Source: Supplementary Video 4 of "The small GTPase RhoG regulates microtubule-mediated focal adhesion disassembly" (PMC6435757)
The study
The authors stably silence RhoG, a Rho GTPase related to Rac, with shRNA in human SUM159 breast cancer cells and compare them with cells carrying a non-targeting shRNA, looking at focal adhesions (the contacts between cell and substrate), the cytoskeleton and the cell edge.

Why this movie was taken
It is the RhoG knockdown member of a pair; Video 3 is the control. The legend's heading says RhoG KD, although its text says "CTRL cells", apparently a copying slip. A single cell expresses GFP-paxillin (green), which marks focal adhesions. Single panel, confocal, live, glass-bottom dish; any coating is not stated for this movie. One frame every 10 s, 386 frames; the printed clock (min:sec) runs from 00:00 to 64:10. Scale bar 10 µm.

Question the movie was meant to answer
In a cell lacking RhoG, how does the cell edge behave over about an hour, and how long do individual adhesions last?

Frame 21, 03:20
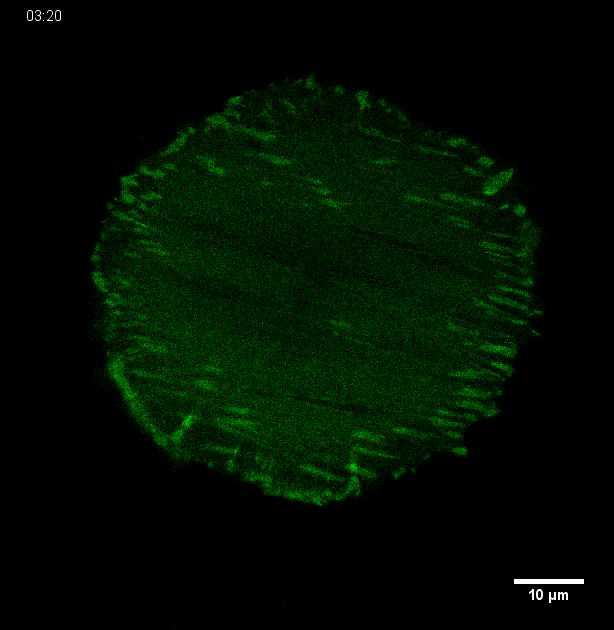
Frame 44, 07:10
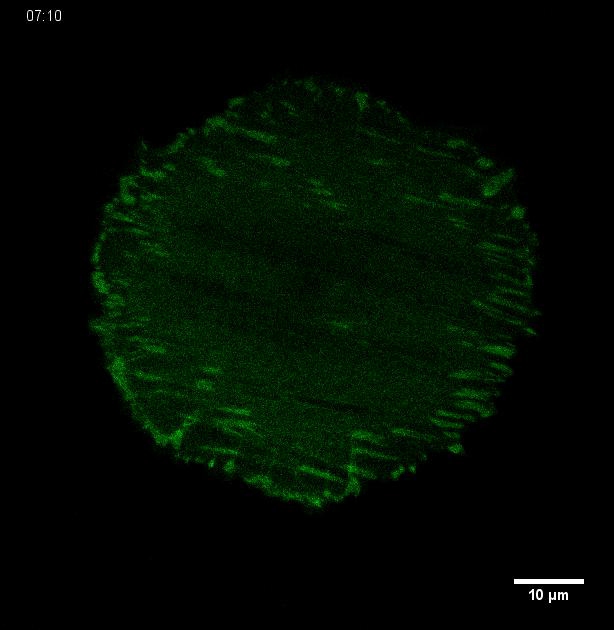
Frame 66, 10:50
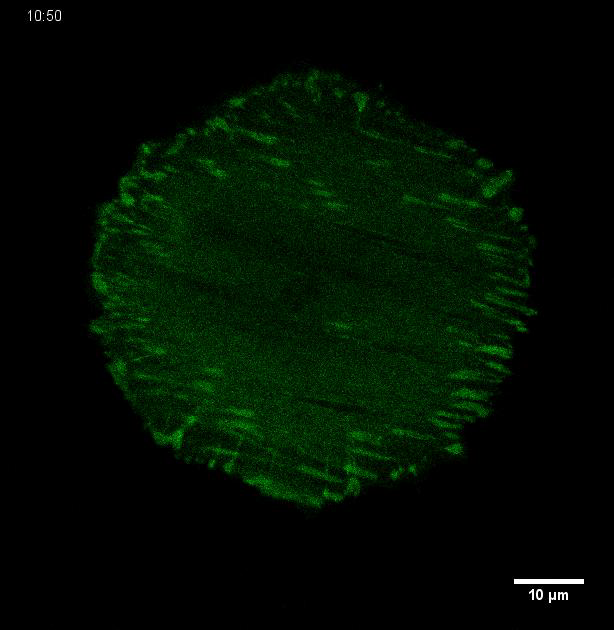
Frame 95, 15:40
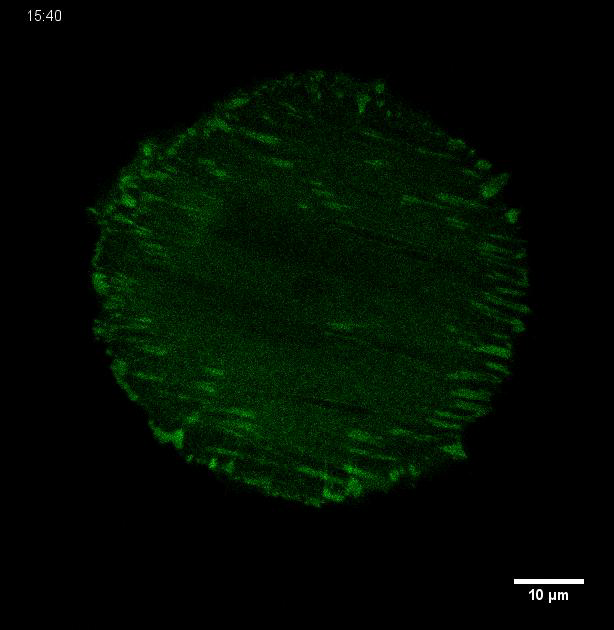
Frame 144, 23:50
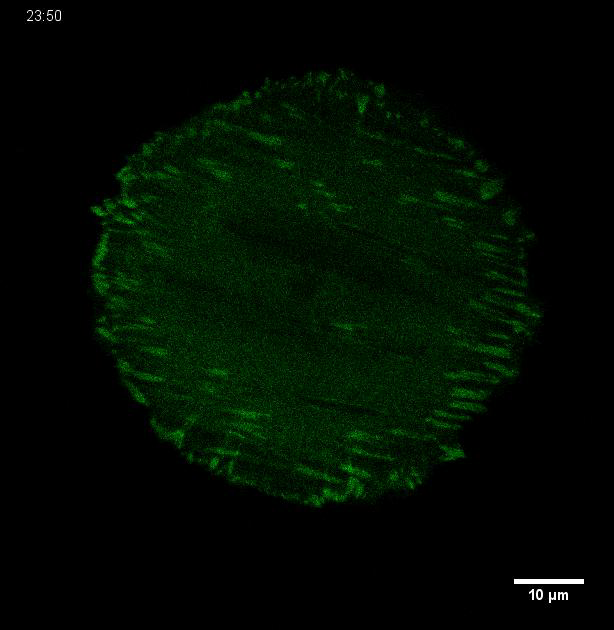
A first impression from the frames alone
Repeated inward-moving paxillin pulses along one adhesion arm, with one late burst. Seen: paxillin brightens along the arm near its base and shifts about 1 µm inward within a minute or two. This happens at about 02:40, 07:40 and 12:20, then the arm stays faint until a sharp flash at about 43:20-44:20. The compact base persists throughout, so this is not simply an adhesion assembling and disassembling. Established: LIM-domain proteins, paxillin among them, can be recruited to strained actin. Inference: each pulse could be a strain or repair event on one actin bundle, or an episode of actin flow carrying paxillin. The roughly 5 min spacing rests on only three early events, so it may not be a true rhythm.

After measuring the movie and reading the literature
Paxillin flashes repeatedly along one adhesion arm
In one cell depleted of RhoG, the adhesion protein paxillin flashed four times in an hour just inside one lasting contact and drifted inward each time, which resembles its known gathering where a tension-bearing actin cable is over-stretched, though actin was not imaged.

What this movie cannot show comes first. It has paxillin only, so actin thinning, zyxin arrival and absence of vinculin are untested, and the paired control, Video 3, is too noisy for the search (35 of 60 false alarms). One test of strain came out against it: texture on the arm inside the flash site moved outward or not at all across the four events (-2, -2, 0, -5 px), though the signal is faint.

The observation itself holds. An arm runs obliquely inward from a compact contact at the lower left. Four flashes begin near frames 15, 44, 73 and 259, all about 2 µm inside the base, and reach about four times cytoplasm, against 2.1-2.3 in the quiet periods. The bright core moves inward in 4 of 4, by 0.25-0.85 µm, less than the first reader's 1 µm. The flash lengthens in 3 of 4; the third only slides. The base stays in place and does not dim in step. In the fourth event a neighbouring streak flashes and lengthens in the same minute. Of 14 strong detections in this cell, 4 are at this arm and no other site recurs.

This pattern resembles strain sites on stress fibres, where paxillin gathers within seconds as a short stretch lengthens and is then repaired (PMC3749209); damage applied with a probe does the same (PMC3711034). RhoG-depleted cells show about four times the phospho-myosin ratio of controls, so heavy tension is plausible. I give strain and repair about 70%. The extension is smaller and slower than published, the third event does not lengthen, and the arm holds paxillin between the early pulses. A brief adhesion that slides inward remains the main rival, and flow may add to the inward drift. A focus change does not fit streaks beside an unchanged contact.

Neither testable movie showed a comparable flash among its inspected candidates (0 of 2), and one of them, Video 2, is also a RhoG-depleted cell. I therefore make no claim about RhoG, and three early events do not make a rhythm. Cell-wide synchrony was tested and is not supported.

The source paper uses this movie for adhesion lifetime and edge motion; the text passages read and Figs 2, 4, 5, 6 and 7 show no flashes. Paxillin recruitment to strained fibres is known. What remains is one small case: repeated firing of one site beside a lasting adhesion. Imaging actin, zyxin and vinculin together would decide it.

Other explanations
1. Brief adhesion assembly and inward sliding on the arm: about 18%. For: steady paxillin on the arm early; event 3 slides at constant length; not excluded without vinculin. Against: about one-minute flashes restarting at the same point, lengthening in 3 of 4, a simultaneous streak elsewhere; the paper's KD adhesions average about 38 min.
2. Actin flow carrying paxillin from the base: about 8%. For: both flash edges move inward in 4 of 4. Against: base shows no matching dip, and flow alone does not give a sudden rise. It may act together with strain.
3. Focus change: about 4%. Against: changes are confined to micrometre streaks while base and cytoplasm stay.
4. A 5-min rhythm: not shown; onset intervals about 29, 29 and 186 frames.

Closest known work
PMC3749209 (opened, passages), nearest: spontaneous transient paxillin recruitment at stress-fibre strain sites, 10 s imaging. Same: marker, brief streak, local lengthening. Differs: mouse fibroblasts with actin imaged, larger and faster extension. It already speaks of 'stochastic cycles of thinning and repair'; what is left as new is only four firings at one site beside a lasting adhesion, in a RhoG-depleted breast cancer cell.
PMC3711034 (opened, passages): AFM-imposed damage recruits paxillin by its LIM domains.
PMC11118565 (opened, passages): zyxin 'flashes' and repair over minutes.
PMC5477492 (opened, passages): zyxin and paxillin on strained fibres under optogenetic RhoA.
PMC8007706 (abstract only): inward-sliding adhesions with a mutant integrin; the rival.

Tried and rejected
Cell-wide synchrony: maximum 8 events per 8 frames; the random-time null has 8, 9 and 11 as its 50th, 95th and 99th percentiles, so no support. Contraction of the cell at the flashes: area does not visibly drop. Loss of paxillin from the base: no step. Inward displacement of the inner arm: came out against. Flash rates across movies: other movies' counts are dominated by noise or moving adhesions, so unused. Five-minute rhythm: three early events are too few.

